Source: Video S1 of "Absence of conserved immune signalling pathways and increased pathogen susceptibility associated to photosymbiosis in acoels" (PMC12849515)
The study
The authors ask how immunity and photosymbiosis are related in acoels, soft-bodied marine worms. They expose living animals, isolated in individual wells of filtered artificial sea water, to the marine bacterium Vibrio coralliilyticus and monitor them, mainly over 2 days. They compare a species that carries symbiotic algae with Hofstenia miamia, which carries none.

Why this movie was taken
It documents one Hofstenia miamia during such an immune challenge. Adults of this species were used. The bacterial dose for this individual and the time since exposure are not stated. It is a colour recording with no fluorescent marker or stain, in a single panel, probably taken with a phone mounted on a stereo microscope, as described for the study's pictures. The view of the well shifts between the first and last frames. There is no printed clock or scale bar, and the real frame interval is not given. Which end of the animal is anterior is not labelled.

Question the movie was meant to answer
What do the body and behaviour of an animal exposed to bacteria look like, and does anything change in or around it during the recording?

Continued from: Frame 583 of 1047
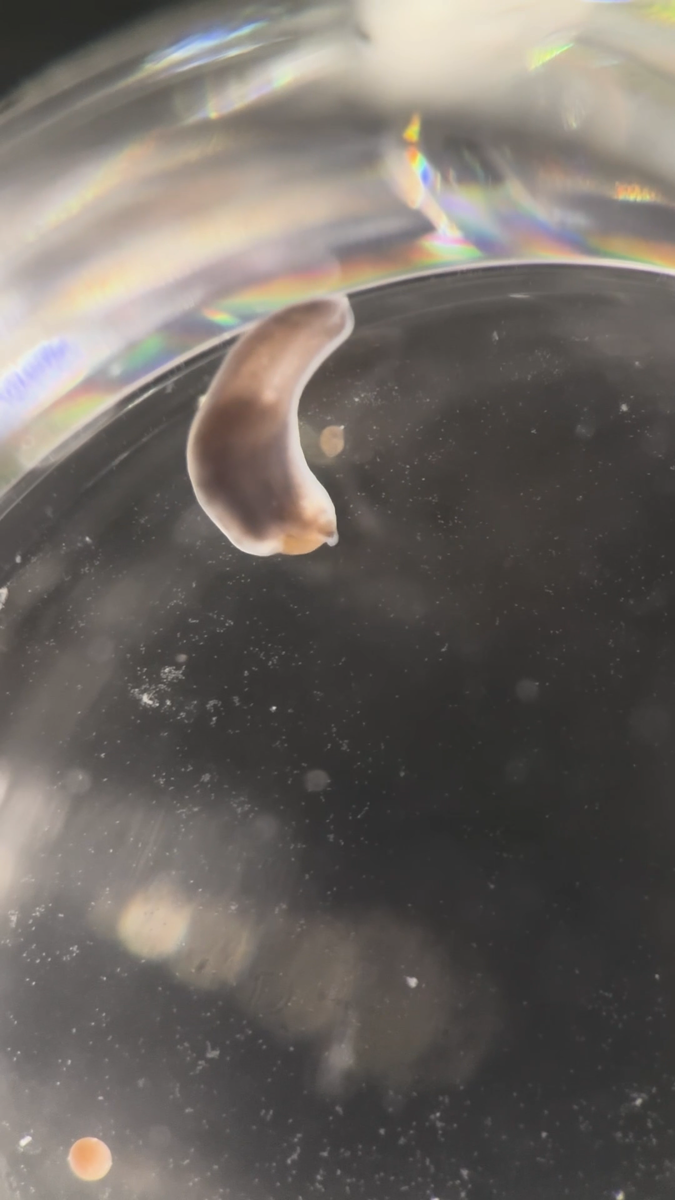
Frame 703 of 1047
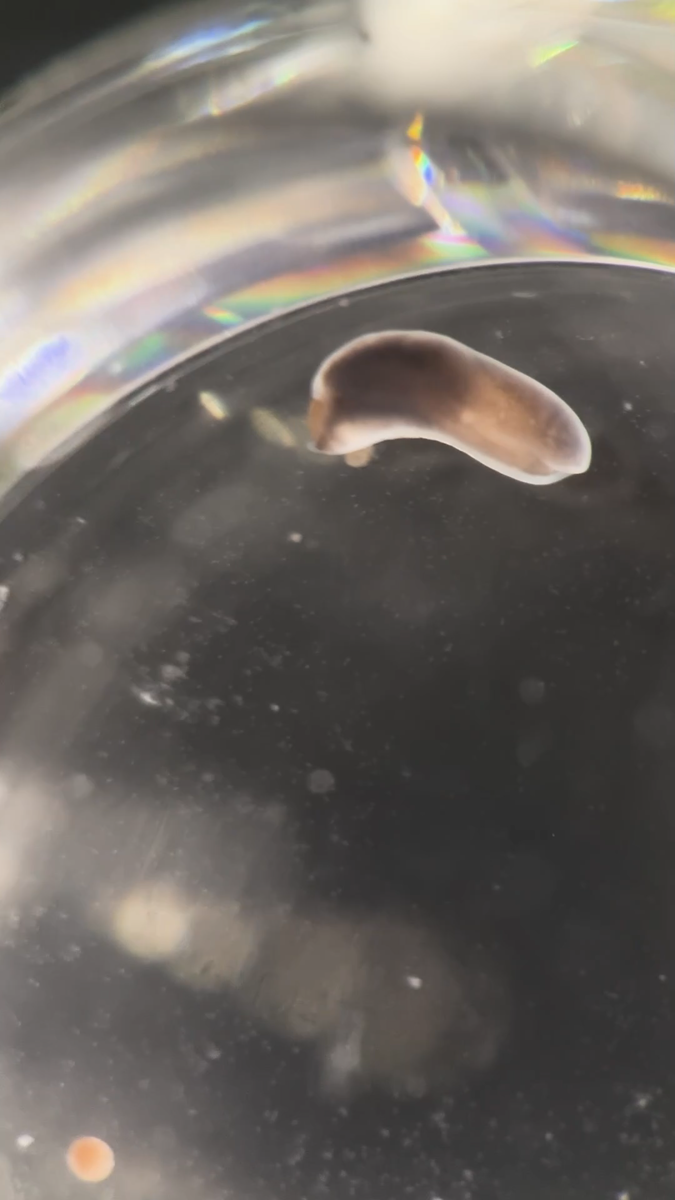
The worm finishes a near U-turn, leaving the wall and gliding back toward open water. Its front bends first, tightening the arc while the tail swings outward; then the body partly straightens as ciliary glide probably draws the rear around. Longitudinal muscle likely releases its one-sided shortening as the new course, about 90 degrees from the last, is reached. Such sequenced steering fits wall avoidance as readily as irritation.

Early in the turn, a small tan fleck about three per cent of a body length across comes free at the edge of the tail bulge and stays on the floor as the tail swings away. That spot was bare before the worm covered it, so the worm brought the fleck or shed it. Its size matches the earlier waist bump, which may have been carried back under the body; a piece of the bulge is also possible.

A small cleft appears at the leading tip, and a pale streak runs back from it to a white spot beside the dark mass. Adults of this species have a translucent ventral tube under the pharynx, with white seminal and prostatic vesicles toward its rear [PMC13004597]. The match supports this end as anterior, though the cleft could be a fold.

The two floor fragments are uncovered again where they lay before. The tail bulge still travels with the body, while the loose lump shifts slightly and becomes partly hidden by the inner rear flank.

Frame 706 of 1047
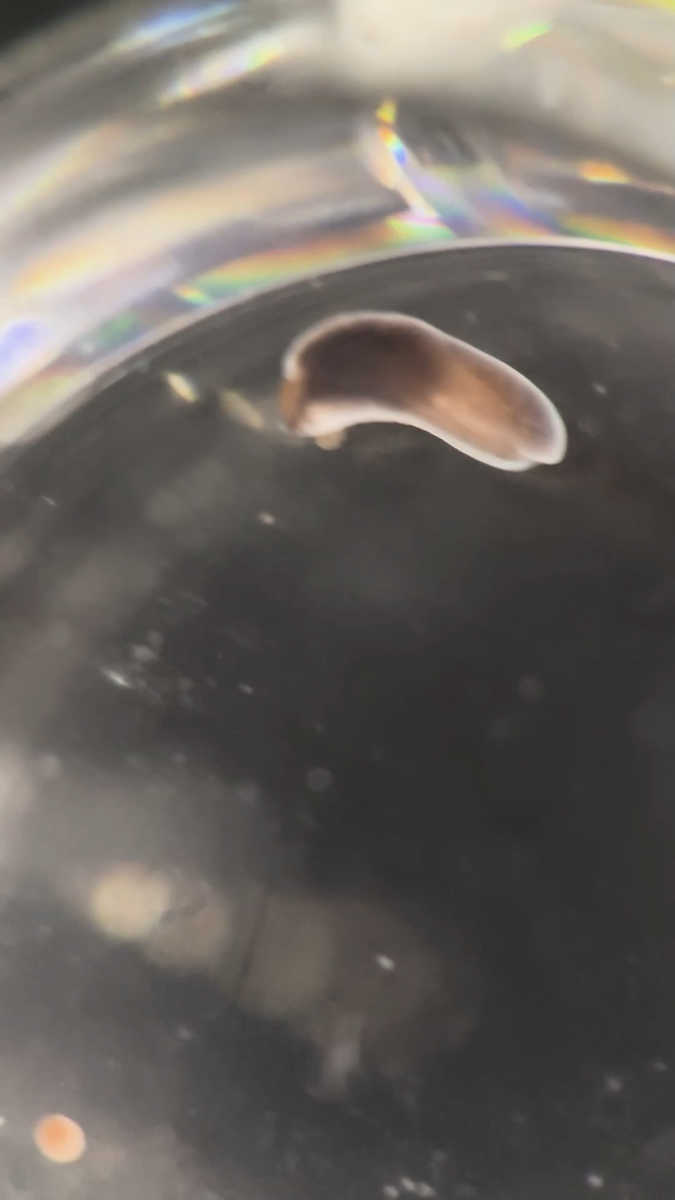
The worm keeps its curved posture and moves on at an unchanged pace. Nearly all its apparent displacement is the view shifting, because the sphere, fragments and floor specks move with it. Against those references the front still gains about three per cent of a body length in only three frames, much as before, and the tail next to nothing. This is probably continuing ciliary glide, with longitudinal muscle still holding the inner flank short, and it shows neither a new squeeze nor a startle.

The cleft at the leading tip persists and looks slightly more open, while the pale streak keeps its place behind it. That is compatible with a terminal mouth, but the image is blurred by the moving view, and a fold held by the same muscle tone could look alike.

The two fragments keep their spacing, the small fleck stays on the floor and the loose lump remains beside the inner rear flank, so nothing new is being released or carried. The tail bulge remains attached, and the margin is continuous.

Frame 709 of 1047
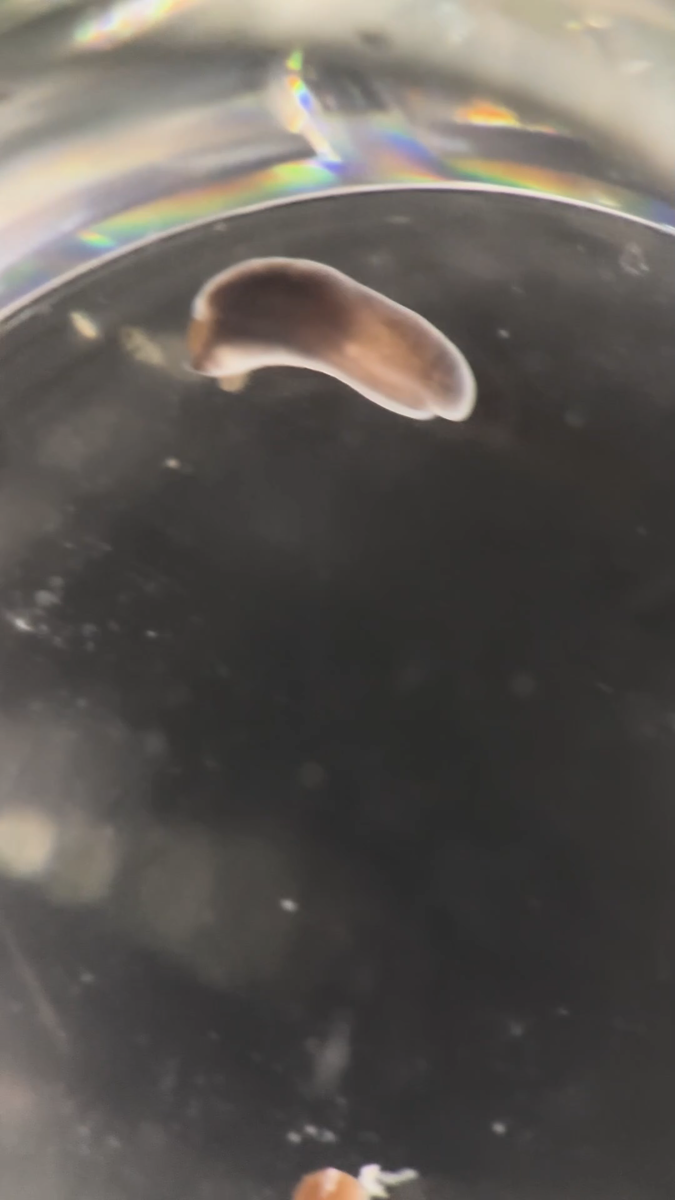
The worm continues its exit from the turn at a steady pace. Measured against the floor specks, its front gains about three or four per cent of a body length while the tail hardly moves. Ciliary glide is probably drawing the front out as longitudinal muscle on the inner flank eases only slightly, since the curve and the dark rear mass persist. The cleft stays at the leading tip through a sharper view, so it is less likely to be a blur effect, but it is still either the mouth or a fold.

The shifting view reveals a second rounded, strongly coloured object far from the worm, with white, ragged material beside it. Both hold their place relative to the floor, so they were already there. A second object fits eggs laid earlier, with the white material perhaps mucus or a torn envelope. However, its visible part looks wider than the first sphere, so expelled contents or shed tissue remain possible. The fragments, loose lump and tail bulge are unchanged.

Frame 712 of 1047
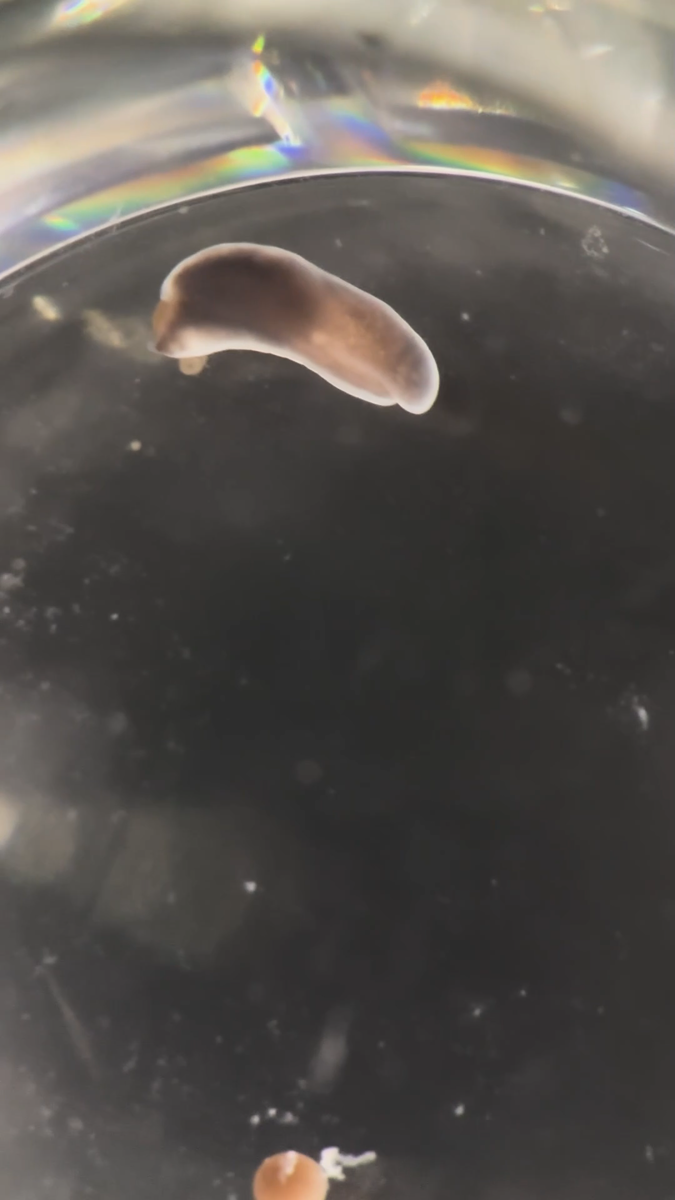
The worm's front keeps feeling its way toward open water while its rear stays put. Against the floor specks the tip moves inward by about three or four per cent of a body length, and the tail shows little measurable motion. Ciliary glide probably stretches the front slightly, with the inner-flank longitudinal muscle still holding the curve.

The outer lobe of the tip now projects a little beyond the inner one, so the cleft looks like a step on the concave side. That modestly favours a crease from bending over the terminal mouth I suggested, though an off-centre view of the mouth remains possible.

More of the second distant object is exposed: it is smoothly rounded, with white material both on and beside it. It spans nearly a quarter of the body length, about 1.6 times the first sphere, so a matching pair of eggs is less likely; a compact mass of expelled contents or tissue is possible. The lump, fragments and tail bulge hold their places.

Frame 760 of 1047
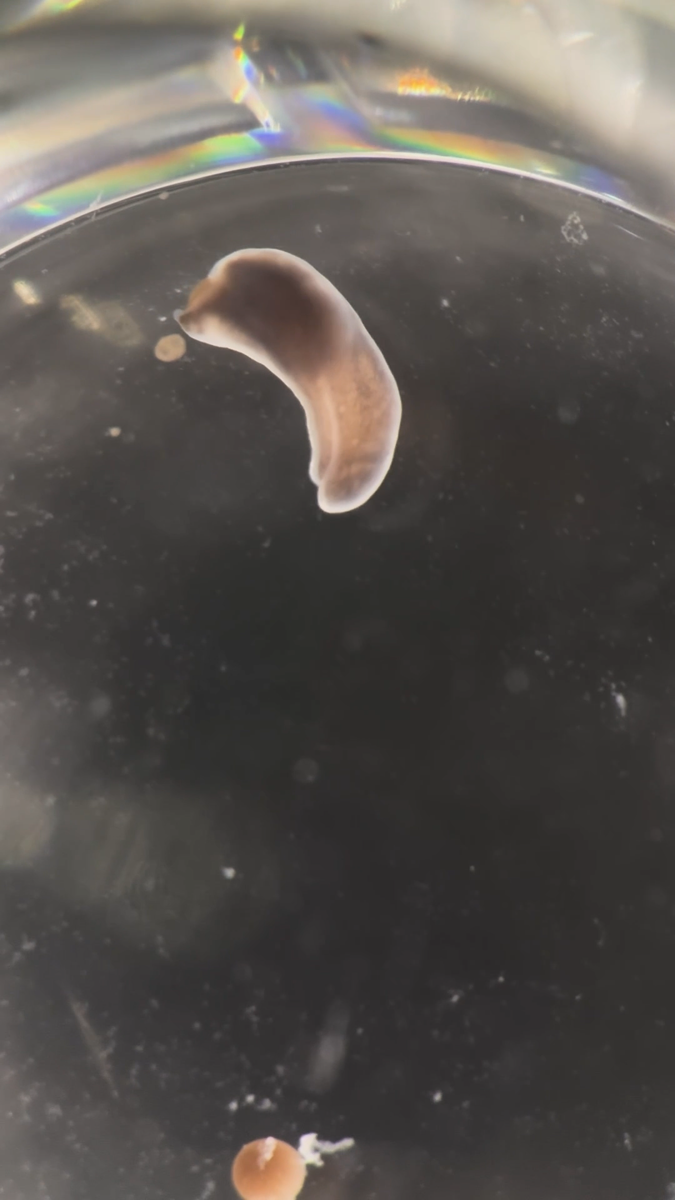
The worm bends into a new turn and then crawls along it, heading toward the middle of the well. Against the floor specks, the front first extends on its old course, then hooks toward the concave side. The tip travels about 40 per cent of a body length and its heading swings by roughly 50 degrees, while the tail follows by only about 15 per cent. Longitudinal muscle probably shortens further on the inner flank as ventral cilia carry the front forward. My earlier reading that the turn was being released therefore held only briefly. Such responsive steering still argues against gross impairment, without excluding infection.

The pale streak now runs lengthwise beside the concave flank and joins the cleft. A furrow raised by bending, the pharynx, or the translucent tube that houses the male organs could each look like this through the body wall.

As the tail withdraws, the loose lump is fully uncovered as a smooth, nearly round disc that stays put, so it is neither attached nor self-propelled here. Its regular outline suits an egg or compact pellet better than torn tissue. The tail bulge travels with the body.

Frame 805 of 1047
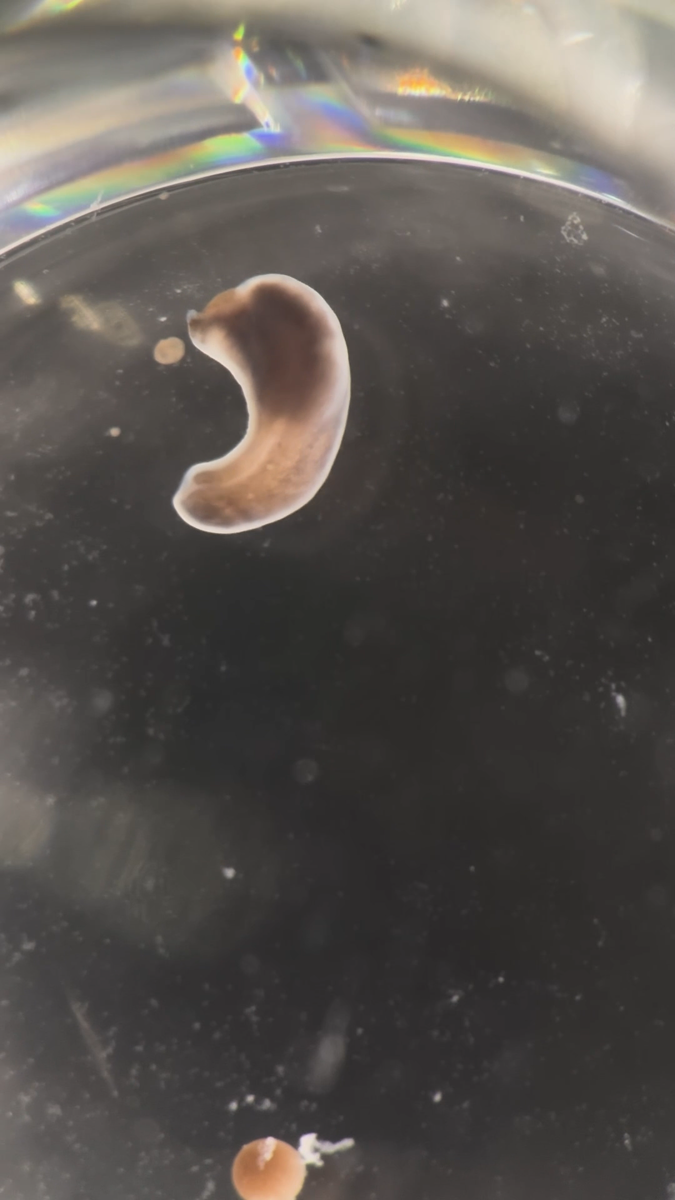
The worm keeps steering to the same side and curls into a C, with its front swinging back toward its own tail. The tip sweeps steadily through about 40 per cent of a body length and its heading turns by roughly 60 degrees, while the tail tip barely moves. The middle is drawn inward and forward, so ciliary glide probably continues as longitudinal muscle shortens the concave flank. Smooth, sustained bending again argues against gross impairment. Repeated turning to one side could be local exploration or a steering bias, and cannot be assigned to bacteria.

The cleft becomes shallow, then returns as a step on the concave side and rounds off as the front extends. That variation favours a bending crease over the mouth, and the pale streak still follows the concave flank.

The dark rear mass keeps its boundary, so no squeezing wave is evident. The tail narrows slightly, but its bulge stays attached; the lump and distant object stay put.

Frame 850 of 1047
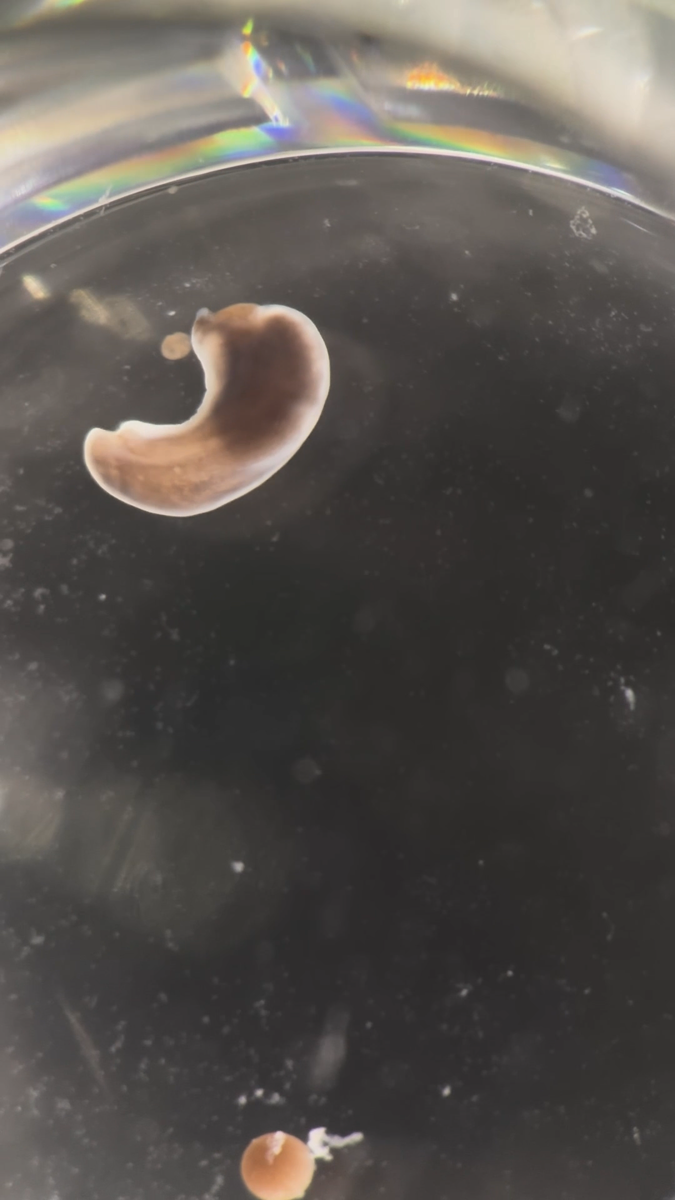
The worm drives its front past its tail instead of closing the C completely. Its tip crosses about a third of a body length and its heading swings another 40 degrees or so toward the same side, while the tail tip stays nearly fixed. The bowed rear margin is drawn inward as the front stretches slightly, so ciliary glide probably continues with the concave flank held short by longitudinal muscle. This remains coordinated movement, with no sign of gross impairment.

The cleft deepens into a notch set back from the tip on the concave side, with a small raised lobe behind it. This strengthens the crease reading over a terminal mouth. The small tan fleck that the worm left on the floor earlier stays still until the notch region reaches it, then disappears from view at the notch. The body has probably covered it; swallowing is possible but was not seen.

The inner tail flank closes almost onto the stationary lump. As the dark rear lobe moves forward, the tan bulge is more exposed but still attached.

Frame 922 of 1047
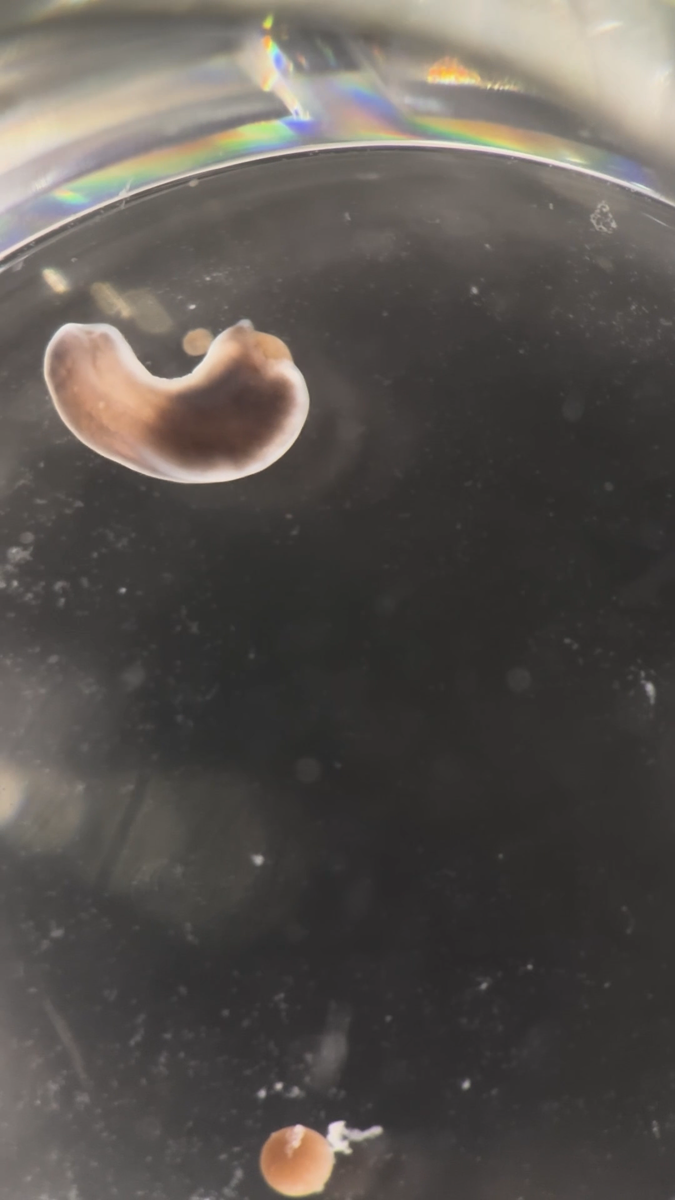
The worm tightens its C and loops back toward ground it has already crossed. Against the floor specks the tip travels about a third of a body length, slowly at first and fastest near the end, as its heading swings another 60 degrees or so and it comes close to the two floor fragments. Longitudinal muscle probably keeps the concave flank short while cilia and late elongation carry the front. Looping like this could be local search, and it again needs coordinated muscle.

The notch first widens between two lobes, then flattens to a shallow dip across the blunt front, with the pale streak running back from it. Because it now lies nearly at the tip, I ruled out the terminal mouth too readily; a crease smoothing as the front extends remains possible.

The tail creeps away from the stationary lump, opening a gap. As the dark rear tissue is drawn forward, the tan bulge becomes more exposed, with an indentation at its outer base, but nothing detaches.

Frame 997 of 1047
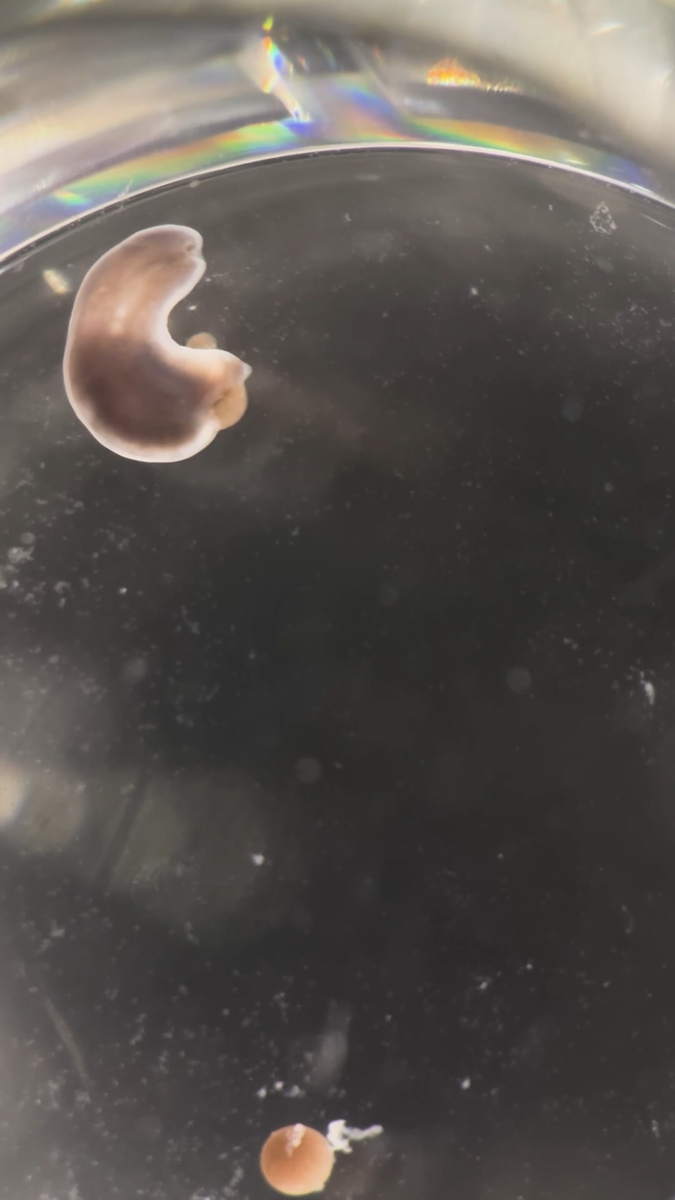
The worm carries its loop through roughly another 90 degrees and again crawls over the two tan floor fragments. The front first extends toward the wall, then bends sharply along it; the tip covers about 40 per cent of a body length. Cilia probably drive the glide while longitudinal muscle shortens the concave flank. The body slides over the fragments without visibly shifting them, since the outer one reappears in its old place, and the loose lump also stays put as the flank overlaps it. Feeding was not seen. Repeated turning to one side remains unexplained, but the sustained coordination again argues against gross impairment.

The notch deepens on the concave side, then ends at the leading tip as a small dark cleft between two lobes, with the pale streak running back to white spots beside the dark mass. That arrangement suits a mouth with the male organs behind it, although the bend also folds tissue here.

The tail swings outward by about 15 per cent of a body length, carrying the bulge. The bulge is now exposed as a smooth, rounded mass with a dark crease at its base. An adhering egg or pellet, or a tissue outgrowth, all remain possible; nothing detaches.

